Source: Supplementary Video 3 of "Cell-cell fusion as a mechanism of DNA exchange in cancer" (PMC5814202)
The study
The authors mix mouse cancer cells that make Cre recombinase with non-cancer cells carrying a Cre-activated reporter, and ask how Cre activity passes from one cell type to the other.

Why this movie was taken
It follows, live, the origin of cells that switch on the reporter. B16-GFP-Cre melanoma cells were added to adherent mouse embryonic fibroblasts (MEF) from loxP-STOP-loxP-tdTomato mice, pre-labelled with CellTracker Blue. Green is GFP, made by the melanoma cells; blue is the dye loaded into the MEF; red is tdTomato, made only after Cre has acted on the reporter locus. Single panel, confocal, colours overlaid. Recording began 2 h after the melanoma cells were added and is stated to cover 2 to 18 h, with an image every 3–4 min. Scale bar 50 µm. No clock is printed in the first or last frame.

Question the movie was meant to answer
Does any cell turn on tdTomato, when, and which labels does that cell carry before and after?

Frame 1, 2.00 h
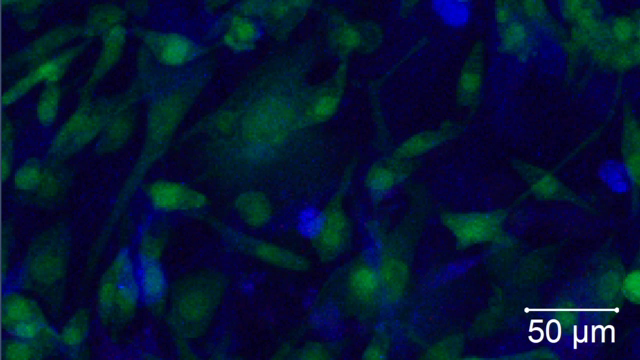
This co-culture asks how Cre activity gets from melanoma cells into fibroblasts. B16 cells make GFP and Cre; the MEF carry CellTracker Blue and a tdTomato gene silenced by a loxP-flanked STOP. Only if Cre reaches a MEF genome can it excise the STOP, and tdTomato must then be transcribed, translated and matured, so its signal should trail the transfer by hours. Cell fusion predicts that tdTomato arises in a cell holding both GFP and dye; Cre passed alone, by vesicles or thin bridges, predicts a dye-labelled cell without appreciable GFP.

The start time is uncertain: among the five videos this one best matches Video 4 (18 to 40 h), so the labelled 2 h may really be about 18 h of co-culture. The melanoma cells are already attached and spread among the fibroblasts, their GFP often strongest over the probable nucleus, as expected if it diffuses freely. A small melanoma cell beside a stellate one sends a slender process of roughly 60 µm toward a cluster, though cytoplasmic continuity is unresolved. The MEF hold dye very unevenly: a few compact bodies are intense, perhaps rounded or dying cells, while flat areas are faint. A large spread cell has GFP, brightest over a broad nucleus-like area, beside a small disc with faint dye, which could mean overlap, dye transfer or fusion already done. No cell shows clear tdTomato, so recombination has not yet produced detectable reporter.

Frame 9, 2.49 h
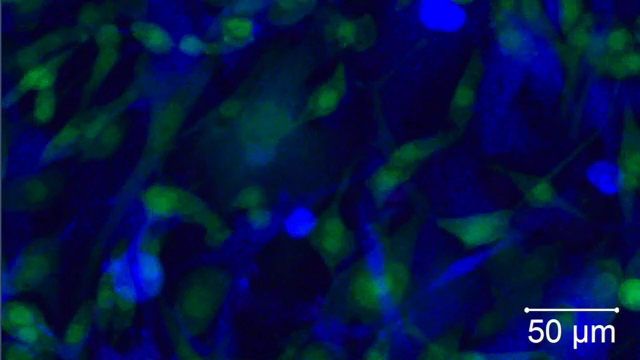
Melanoma cells and fibroblasts are rearranging their contacts faster than any reporter could respond. A spindle-shaped melanoma cell abruptly loses its long process at about 2.3 h, and a compact body holding both GFP and dye appears in its place. By 2.43 h that body is no longer distinct, and the brighter neighbouring melanoma cell has extended a curved lobe to the same spot. Actomyosin-driven retraction followed by crawling could explain this; fusion is possible but would need a membrane marker or visible cytoplasmic mixing.

Nearby, a rounded GFP cell is replaced within minutes by two smaller bodies, the lower richer in dye. Division is plausible, but daughters should share similar label, so overlapping cells are an alternative. A sharp-edged dark gap opens beside them, probably where cells pulled away.

Dye looks brighter across the whole field, by about a quarter, while GFP does not. Cells cannot make this dye and spreading would dim it, so a focus or detection shift is likelier than any biology, and an early gain of dye in one cell is not evidence of transfer. No cell yet shows tdTomato.

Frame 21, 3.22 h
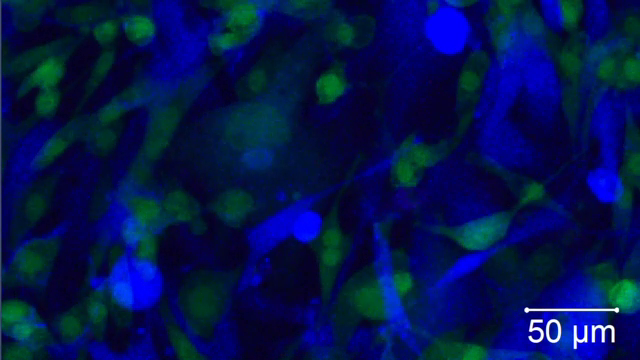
The fibroblasts and melanoma cells keep crawling and pulling on each other, making and breaking contacts through which Cre could later pass. Beside the cell-free gap, a dye-rich MEF goes from a diffuse patch to a well-defined spindle from about 2.85 h, its thin process reaching the melanoma cells above. It probably polarised and thickened, though a focus shift could contribute. The melanoma cells it meets shorten into a compact, lobed group. Contact alone does not show fusion.

Another spindle-shaped melanoma cell rounds gradually from about 2.7 h. Rounding could precede mitosis or reflect weakened adhesion; no division follows yet. The stellate cell's body stays anchored while its small neighbour's long process becomes thin and faint.

The GFP pair I called a possible division is now one rounded body, so overlapping cells look likelier. The large spread cell still carries both labels, making it a candidate to follow, but no cell shows convincing tdTomato, which cannot exclude Cre transfer already under way.

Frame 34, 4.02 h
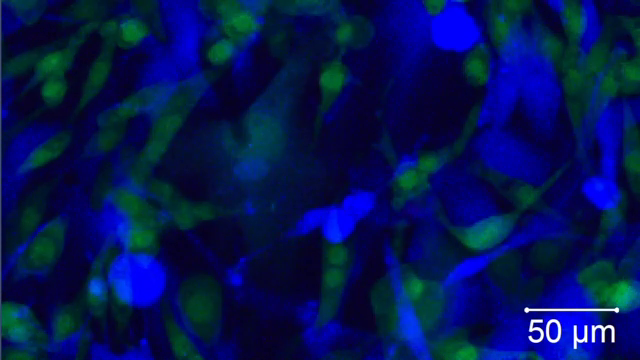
The dye-rich MEF beside the gap probably divides. It withdraws its long process and rounds within about 8 min of 3.22 h, stays compact to 3.59 h, and by 3.77 h three dye-rich bodies sit where the rounded MEF and its compact neighbour had been two. By 4.02 h the outer two are lengthening in opposite directions, as daughters do when they re-adhere. Chromosomes are unlabelled, so fragmentation of the neighbour remains possible.

One body overlies a melanoma cell with two nucleus-like GFP spots. That cell loses its upper process yet keeps its GFP distribution, so overlap is likelier than fusion. Above, a rounded melanoma cell grows a tail and re-spreads without dividing. The double-labelled spread cell develops a notch, a dark indentation beside its GFP-richer area, probably from local retraction or a cell crossing it.

A dye-containing body below the melanoma cluster carries a weak signal in the tdTomato channel without obvious GFP. That signal has been there since the start and is not increasing, so autofluorescence or old debris is likelier than new recombination.

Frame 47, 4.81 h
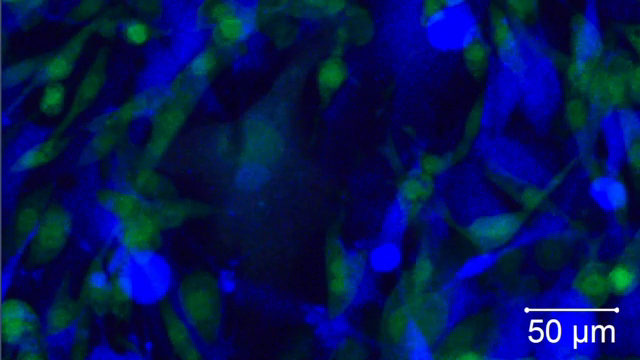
The probable daughters of the dividing MEF finish re-adhering, which strengthens the case for mitosis. By 4.26 h one daughter has stretched into a spindle along the melanoma cluster, and it has thinned and dimmed by 4.81 h, as expected when a fixed amount of dye spreads through a flatter cell. The other stays compact until about 4.44 h, then spreads within some 15 min over the melanoma cell with two nucleus-like spots. The body between them stays round and drifts away intact, so it was probably the original compact neighbour and is not fragmenting.

Dye now veils that melanoma cell, but the veil reaches beyond its edge, and its GFP stays concentrated on one side without filling the dye-bearing area. Crawling over it is therefore likelier than fusion, although the cells now share a broad contact where Cre could pass.

The large double-labelled cell may be making its first tdTomato. From about 4.4 h its thin cytoplasm creeps above areas of similar GFP and dye elsewhere, a difference too small to be sure of yet; only continued brightening would establish it. The body below the melanoma cluster that already had signal in the tdTomato channel fades, so it was not recombining.

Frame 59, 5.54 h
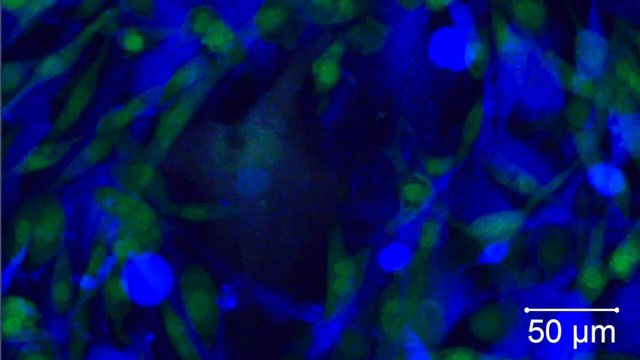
The large double-labelled cell is starting to make tdTomato. Its reporter signal above comparable neighbouring areas, barely detectable at 4.81 h, grows nearly threefold by 5.54 h across its broad cytoplasm, while its GFP and dye there stay level and neighbouring cells show no similar rise. The cell still carries one GFP-richer and one dye-richer nucleus-like area, so a fused cell is the leading idea: melanoma Cre would reach a MEF nucleus in shared cytoplasm, and reporter protein would follow after hours of expression and maturation. Overlap with an adjacent MEF that received Cre is not excluded, and the signal is still weak.

By the gap, a compact melanoma cell resolves from about 5.05 h into a GFP-rich core inside a fainter rim, with dark vacuole-like spaces between them by 5.30 h. This could be a vacuolated cell around its nucleus or one cell engulfing another. Nearby, a dye-rich spindle shortens against a GFP-and-dye cell without visibly losing its separate identity.

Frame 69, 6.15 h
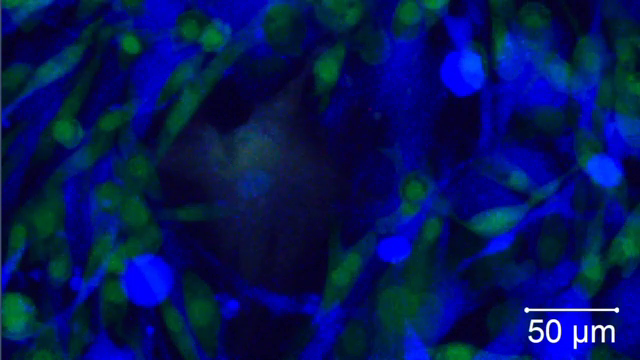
The large double-labelled cell keeps accumulating tdTomato, still weakly. The reporter in its cytoplasm rises by about half again to 6.15 h, and it now shows over the GFP-richer nucleus-like area too, beside the dye-richer one. The cell's upper notch deepens, and retraction could concentrate labels, but GFP and dye in the same cytoplasm stay level, so new protein is the better reading. That fits Cre acting on a MEF genome inside a fused cell.

Elsewhere, contacts change without clear fusion. A melanoma cell slides across a rounded, dye-rich MEF: their double-labelled zone grows steadily from a sliver, with a sharp edge, which favours overlap over mixing. The dye-rich spindle that had shortened against a GFP-and-dye cell re-extends by 6.15 h, confirming it stayed separate. Beside the gap, a spindle-shaped melanoma cell, unchanged to 6.03 h, is about half as bright in the same outline at 6.09 h and gone at 6.15 h, with no rounded body nearby. Loss of soluble GFP through a ruptured membrane fits this better than retraction, though detachment is possible. Another melanoma cell, far left, has rounded by 5.97 h, perhaps before mitosis.

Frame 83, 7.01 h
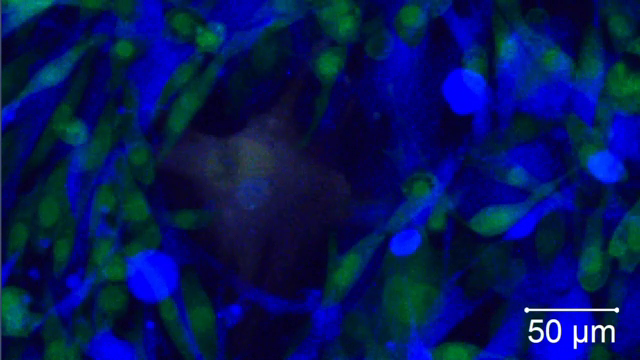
The large double-labelled cell now makes tdTomato, and Cre-mediated recombination is well supported. Reporter in its cytoplasm nearly doubles between 6.15 and 7.01 h, out into its arms and right margin, while GFP and dye there hardly change. Retraction would concentrate all labels together; a rise in tdTomato alone is what new protein filling shared cytoplasm should give. The cell also reshapes, its notch broadening and its outline becoming angular. The dye-richer nucleus-like area persists below the GFP-richer one. Beside the latter, the dark indentation present since about 3.8 h is now ringed by cytoplasm, which gives the look of a second rounded outline; a hole or thin patch is likelier than an extra nucleus. Because both labels preceded tdTomato, fusion remains the leading explanation, though the fusion itself was not seen.

Elsewhere, the double-labelled zone on the rounded, dye-rich MEF shrinks and fades, supporting overlap without mixing. The dye-rich spindle shortens again beneath its melanoma neighbour, while the vacuolated melanoma cell keeps its core and rim. Neither shows tdTomato.

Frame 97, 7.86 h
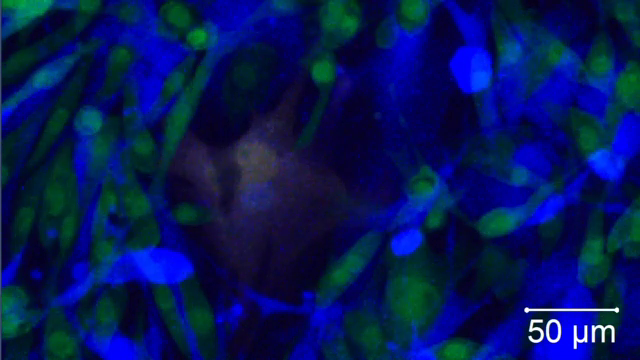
The large double-labelled cell keeps accumulating tdTomato, its total reporter growing by about a third by 7.86 h, as expected of a stable protein building up after recombination. The gain is clear in the left arm and strongest over the GFP-richer nucleus-like area, while the dye-richer one remains beside it. From about 7.3 h the dark indentation that has sat next to the GFP-richer area since about 3.8 h lengthens into a cleft, perhaps a hole or thinned strip where the sheet is pulled apart, or a cell pressing on it.

Elsewhere, a rounded, dye-rich MEF left of and below this cell elongates from about 7.4 h into a horizontal, spindle-like form, consistent with re-spreading without division. On another rounded MEF, far right, a sharp-edged double-labelled zone enlarges and then shows a rounded, shifting spot, probably an overlapping melanoma cell. The dye-rich spindle beneath its melanoma neighbour re-extends. None of these shows tdTomato, so overlap or contact has not yet given detectable reporter.

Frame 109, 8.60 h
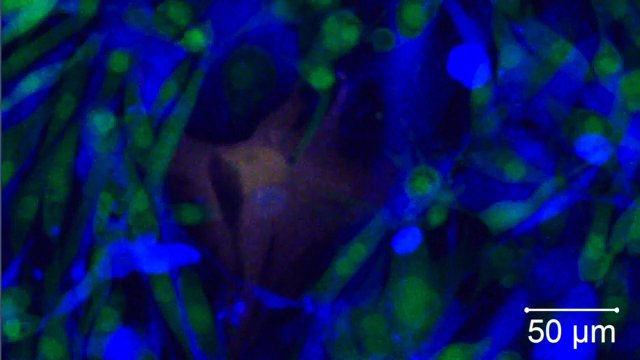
The large double-labelled cell makes more tdTomato and spreads as it does so. From 7.86 to 8.60 h its total reporter grows by about a third while the area it fills grows by roughly 15%, so synthesis outpaces dilution by spreading. Weak tdTomato becomes easier to follow into the right margin and a thin upper-right process beside a melanoma cell. The GFP-richer nucleus-like area broadens from about 22 to 27 µm from about 8.2 h and its GFP begins to fall, although other melanoma cells keep theirs. Flattening of the nucleus would do both, and would also explain why tdTomato over it briefly stops rising. The dye-richer area stays distinct below, keeping a fused cell the leading idea. The neighbouring cleft widens at its top and tapers downward, which suits a cytoplasm under tension or a gap between lobes.

On the far right, an irregular body carrying dye and some GFP rounds up by about 8.2 h against a melanoma cell, perhaps before division or while losing adhesion. On the other rounded MEF, the double-labelled zone contracts as a GFP-containing area appears just beneath it, supporting overlap again. Neither shows tdTomato.

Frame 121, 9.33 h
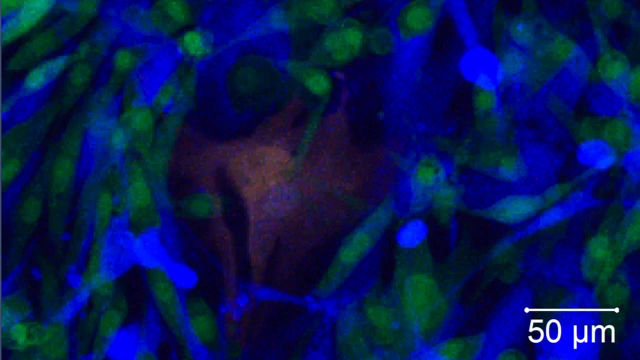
The large double-labelled cell keeps accumulating tdTomato, and recombination is secure. Its total reporter rises by about a fifth to 9.33 h across the body and right margin. The GFP-richer area keeps flattening, to about 32 µm across, and its GFP is now roughly a quarter below its level at 8.2 h, with no such loss in other melanoma cells; a fall in melanoma-driven GFP synthesis could add to the thinning. The dye-richer nucleus-like area is losing contrast as tdTomato tone rises around and over it, while the GFP-richer one still stands out beside it. Reporter spread through the whole cytoplasm around both areas suits a shared cell, though fusion itself was never seen. The cleft narrows at its top and lengthens downward, separating a thin left strip from the main body. That favours a gap between lobes under tension over a cell pressing from above.

On the far right, a melanoma cell's GFP-rich area slides past one rounded, dye-rich MEF, which flattens. On the other, a GFP spot becomes compact just below the sharp double-labelled zone. Neither MEF shows clear tdTomato, so overlap remains likelier. Left of the large cell, what looked like one dye-rich MEF shows a crease and is probably two overlapping MEF, the right one bending downward.

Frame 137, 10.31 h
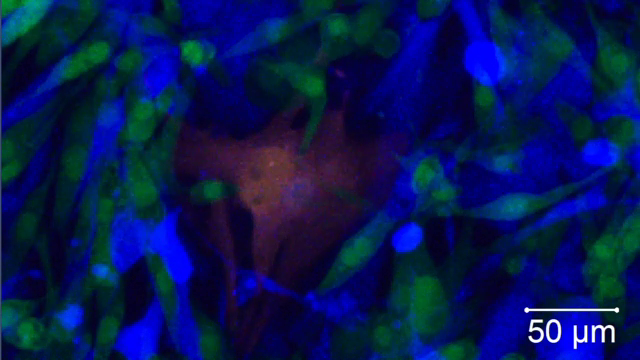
The large cell keeps building up tdTomato, and its nuclei become easier to read. Reporter signal rises gradually in its left arm and around the GFP-richer area, where from about 9.6 h small dark spots appear, probably nucleoli or similar structures that exclude fluorescent protein. That supports this area being a nucleus. The dye-richer one stays a distinct, smaller disc and shifts from below the GFP-richer area to its side, so two nuclei moving against each other in one tdTomato-filled cytoplasm, with fusion as the origin, remains the leading reading. The cleft shortens from its top as the lobes close together.

To the left, a long, dye-rich process is lost between 9.82 and 10.00 h, leaving compact bodies along its path. Abrupt retraction that sheds fragments, or rounding of a separate thin cell, could explain this. One body gains a mixed GFP-and-dye look over a melanoma cell, probably by overlap. Of the two overlapping dye-rich MEF, the right one shortens and sends a point upward as they separate. Neither shows tdTomato.

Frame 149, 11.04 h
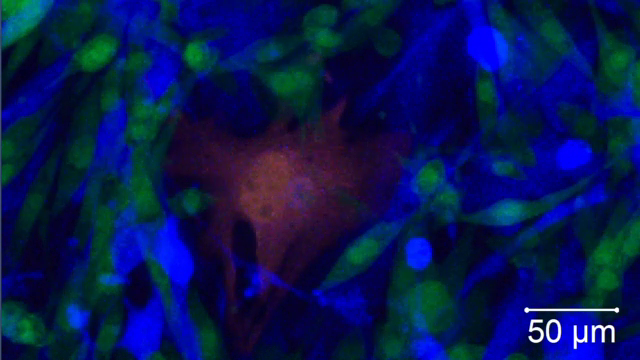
The large cell keeps making tdTomato while its link to the melanoma cell above proves separable. That cell's GFP-rich tongue over the upper margin thins and withdraws, mostly between about 10.7 and 10.92 h. The large cell stays intact and its GFP-richer area remains, so the tongue was probably an overlying process and not a source of ongoing mixing.

Reporter is now clearer in the left arm, right margin and pointed upper process. The dark spots still mark the GFP-richer area as probably nuclear, but at roughly 30 µm across it is about twice the size of nearby melanoma nuclei. It could be a flattened polyploid nucleus or several pressed together, which these images cannot separate. The cleft shortens further as its upper walls close.

On the far right, a rounded dye-rich MEF drifts about 15 µm toward the large cell, and a melanoma cell at upper left gradually rounds. The spindle carrying GFP and dye still shows no tdTomato: double label alone does not predict reporter.

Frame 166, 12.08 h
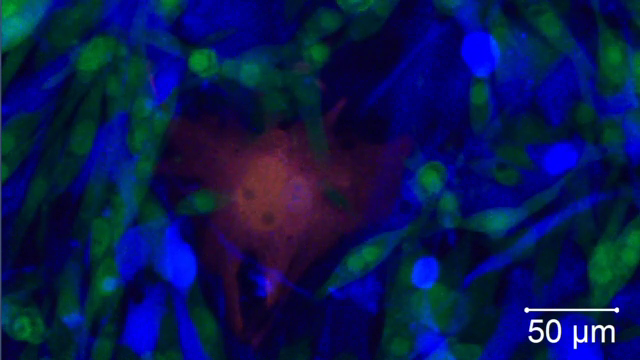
The large cell is remodelling as it keeps accumulating tdTomato slowly. Its cleft closes from the top downward, mostly between about 11.2 and 11.5 h, as reporter-filled cytoplasm covers the gap. By 12.08 h only two narrow, tapering tails remain apart, supporting a gap between lobes of one cell.

The nuclear picture strengthens too. Two dark spots now stand out in the GFP-richer area where several small ones had been, perhaps because nucleoli merged, though focus could matter. Beside it, the dye-richer disc gains a clearer oval outline with internal dye spots, as expected of a second, MEF-derived nucleus.

The melanoma cell above extends a thin process over the upper margin again, and another at left elongates onto the large cell's edge. Both keep distinct GFP outlines, so contact without mixing is likelier.

On the far right, a small GFP-and-dye patch shrinks, leaving an oval GFP cell by 12.08 h, probably because overlapping cells separated. The double-labelled spindle still shows no tdTomato.

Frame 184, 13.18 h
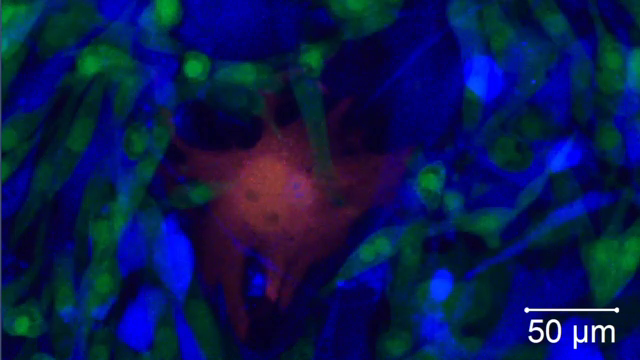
The large cell pulls in its upper margin while still accumulating tdTomato, as expected of a contractile, well-spread cell with a stable reporter. Dark gaps open between it and the melanoma cells above, mostly from about 12.4 to 12.8 h, and its edge becomes concave, leaving thin, reporter-filled processes that probably mark persisting adhesions. Retraction may concentrate tdTomato locally, but the whole body also brightens gradually. The two dark spots persist in the GFP-richer area, while the dye-richer disc loses contrast as reporter rises around it.

On the far right, the oval GFP cell I thought had separated meets a neighbouring GFP body again. They form a lobed mass with dark, vacuole-like spaces by 12.63 h, then a smooth disc about 23 µm across by 13.18 h. Overlap, engulfment or fusion between melanoma cells could explain this; it shows no tdTomato.

The double-labelled spindle extends its process across a rounded, dye-rich MEF, again without reporter.

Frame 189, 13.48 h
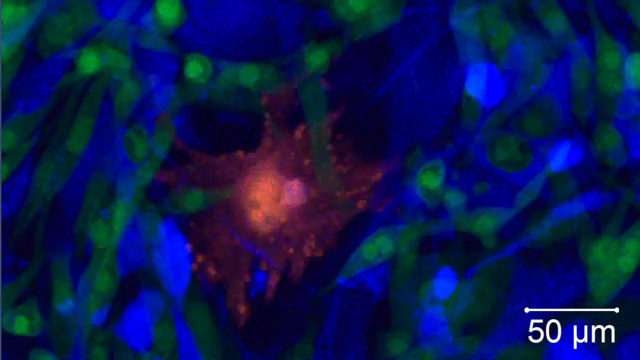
The large tdTomato cell suffers an abrupt crisis and is probably starting to die. It is almost unchanged until 13.42 h, but by 13.48 h its margins have become ragged and are studded with bright bodies a few micrometres across. Both nucleus-like areas shrink and brighten. Blebbing with nuclear condensation could explain this. Some thin outer arms dim, yet the reporter in the cell as a whole does not fall and most of its cytoplasm is slightly brighter, so the protein is being gathered into blebs and a shrinking body and the membrane is probably still largely intact. That suits early apoptosis better than immediate lysis, but no membrane-integrity or caspase marker is present, and the cause, perhaps unstable fusion or light damage, is unknown.

The crisis also tests the shared-cell idea. Both nucleus-like areas respond together, as expected of two nuclei in one cytoplasm, and several bodies seem to hold both GFP and tdTomato. The melanoma processes touching the cell keep their shape and GFP, so they belong to separate, intact cells. Neighbours show no comparable response.

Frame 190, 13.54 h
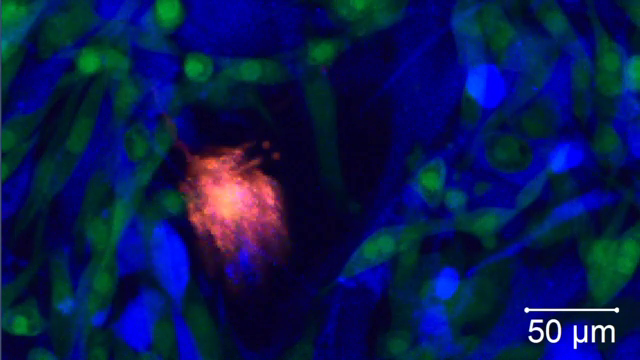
The large tdTomato cell collapses inward, shrinking within one frame interval of a few minutes from roughly 130 µm across to a mass about 60 µm wide. This looks like a highly tensioned cell losing its adhesions while actomyosin contracts. In other dying cells, caspase cleavage of ROCK1 is needed for such forceful contraction and blebbing (PMC8087448), but simple detachment under tension could also do it. One thin reporter-filled fibre still anchors it at upper left, and two small round bodies are left behind, probably shed blebs.

The mass is much brighter than the spread cell, as expected when retained protein piles into a thicker body, so the membrane is probably still largely intact. The streaked look of the mass suggests that it is still moving during the scan, and the two nucleus-like areas cannot be told apart within its bright core. They do travel with the contracting cytoplasm, supporting one shared cell. The melanoma process over its right side stays behind with its GFP, confirming a separate cell.

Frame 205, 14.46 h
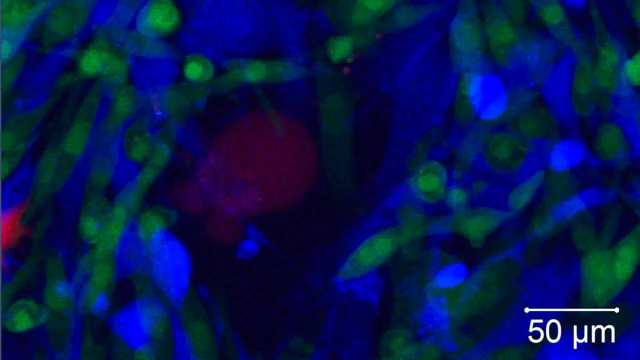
The large tdTomato cell finishes dying, and the end is lytic. It first rounds into a smooth sphere about 36 µm across with one side lobe, shedding small reporter-filled bodies. It holds that form to 14.34 h, retaining reporter, then within one interval, by 14.40 h, it balloons and dims. By 14.46 h it has become a faint balloon about 55 µm across with smaller blisters. Water influx through a failing membrane could explain this; swelling alone would dilute the protein about fourfold, and loss of visible GFP suggests that leakage adds to it. Secondary necrosis after apoptosis fits best with the blebbing and contraction that came first, but primary necrosis is not excluded.

A GFP-richer and a dye-richer area stay side by side, several micrometres apart, within one sphere until lysis, strengthening the two-nucleus reading. A dye-rich fragment without tdTomato remains below, where it had lain for hours, so it is probably from a separate MEF.

At the left edge, a second strongly tdTomato-positive cell enters from about 13.85 h. It switched on unseen, so its origin is unknown, but recombination was not confined to the dying cell.

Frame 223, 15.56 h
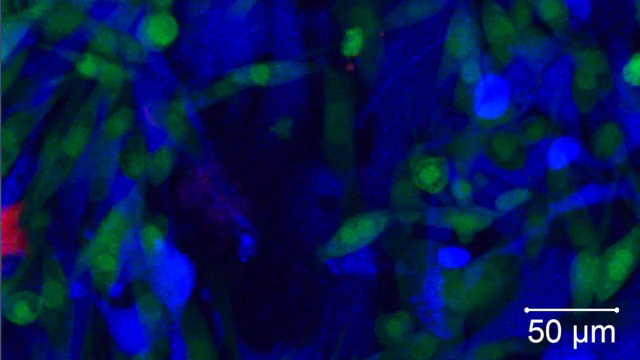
The large tdTomato cell completes its lysis, releasing its soluble protein. Its balloon is almost invisible by 14.64 h and gone by 14.82 h, too complete a loss for swelling alone, so membrane rupture and leakage are likely. An irregular remnant carrying weak tdTomato and dye persists to 15.56 h, dimming slowly. CellTracker dyes can bind proteins covalently, so the remnant is probably insoluble cytoskeleton and condensed nuclear material. It lies where the sphere had been, closer to its GFP-richer side than to its dye-richer one, so its position does not reveal which parent it came from. GFP is no longer visible in it, so the end state alone would hide the melanoma contribution.

Neighbours respond to the opened space. A MEF at the gap's right margin advances, its dark, vacuole-like spot moving more than 20 µm before slowing near 15.0 h, as expected of migration into free substrate. A thin melanoma process that had reached over the dead cell's upper margin is lost by about 14.8 h, leaving a small lobed GFP body, while the broader one on the right persists.

The second tdTomato cell stays bright at the left edge, so its lasting signal contrasts with the first cell's leakage.

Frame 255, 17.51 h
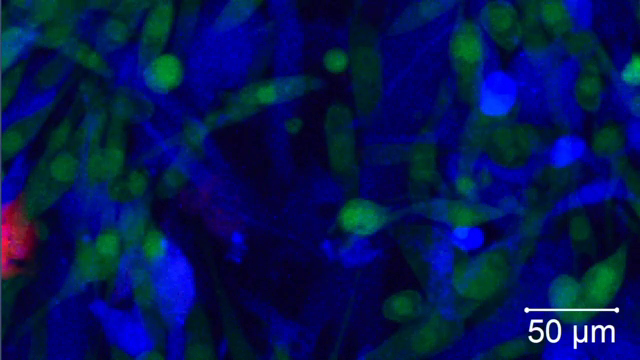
Surviving MEF are filling the space left by the dead tdTomato cell. Dim, dye-bearing sheets and fine processes reach into the gap from both sides, most clearly after about 16.8 h, and by 17.51 h some cross or cover its remnant. Migration into free substrate explains this well, and needs no new dye. The remnant keeps fading but persists, as expected of insoluble debris that neighbours have not cleared.

The second tdTomato cell extends further into the field with an uneven margin and brightens slightly, so it has not lysed like the first. A magenta-like tone inside hints at dye, though an overlapping MEF could cause it. Any GFP in it is weak, about a third of the first cell's relative to reporter, which could mean dilution, lost GFP expression or Cre that arrived without much melanoma cytoplasm; its origin stays open.

The melanoma cell right of the gap with a GFP-rich core and fainter rim vanishes in a single interval, between 16.41 and 16.47 h, by detachment or lysis. The spindle beside the gap shortens and rounds gradually. Other cells carrying both labels still show no tdTomato, so overlap or contact has not sufficed within this recording.

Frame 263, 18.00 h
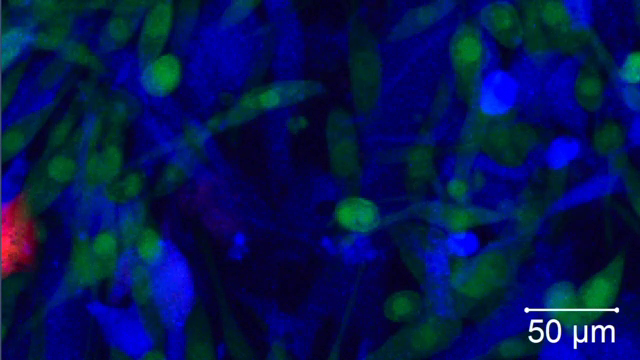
A melanoma cell at lower right probably lyses, much as the first tdTomato cell did but faster. Its nucleus still stands out by GFP at 17.57 h. By 17.69 h that contrast blurs into a broader, even oval, which fades in place by 17.76 h and is gone by 17.82 h, leaving a dark space. Swelling followed by leakage of soluble GFP through a failing membrane fits this better than crawling or detachment. A small round GFP cell above the gap instead disappears in one step between 17.82 and 17.94 h, so detachment is likelier there. The spindle beside the gap rounds further.

The second tdTomato cell stays bright and the remnant persists faintly. No other cell convincingly switches on the reporter, so the recording ends with one followed recombination, in a cell that carried GFP and dye before tdTomato. This supports fusion, although the joining itself was never seen and the second cell's origin remains unknown.

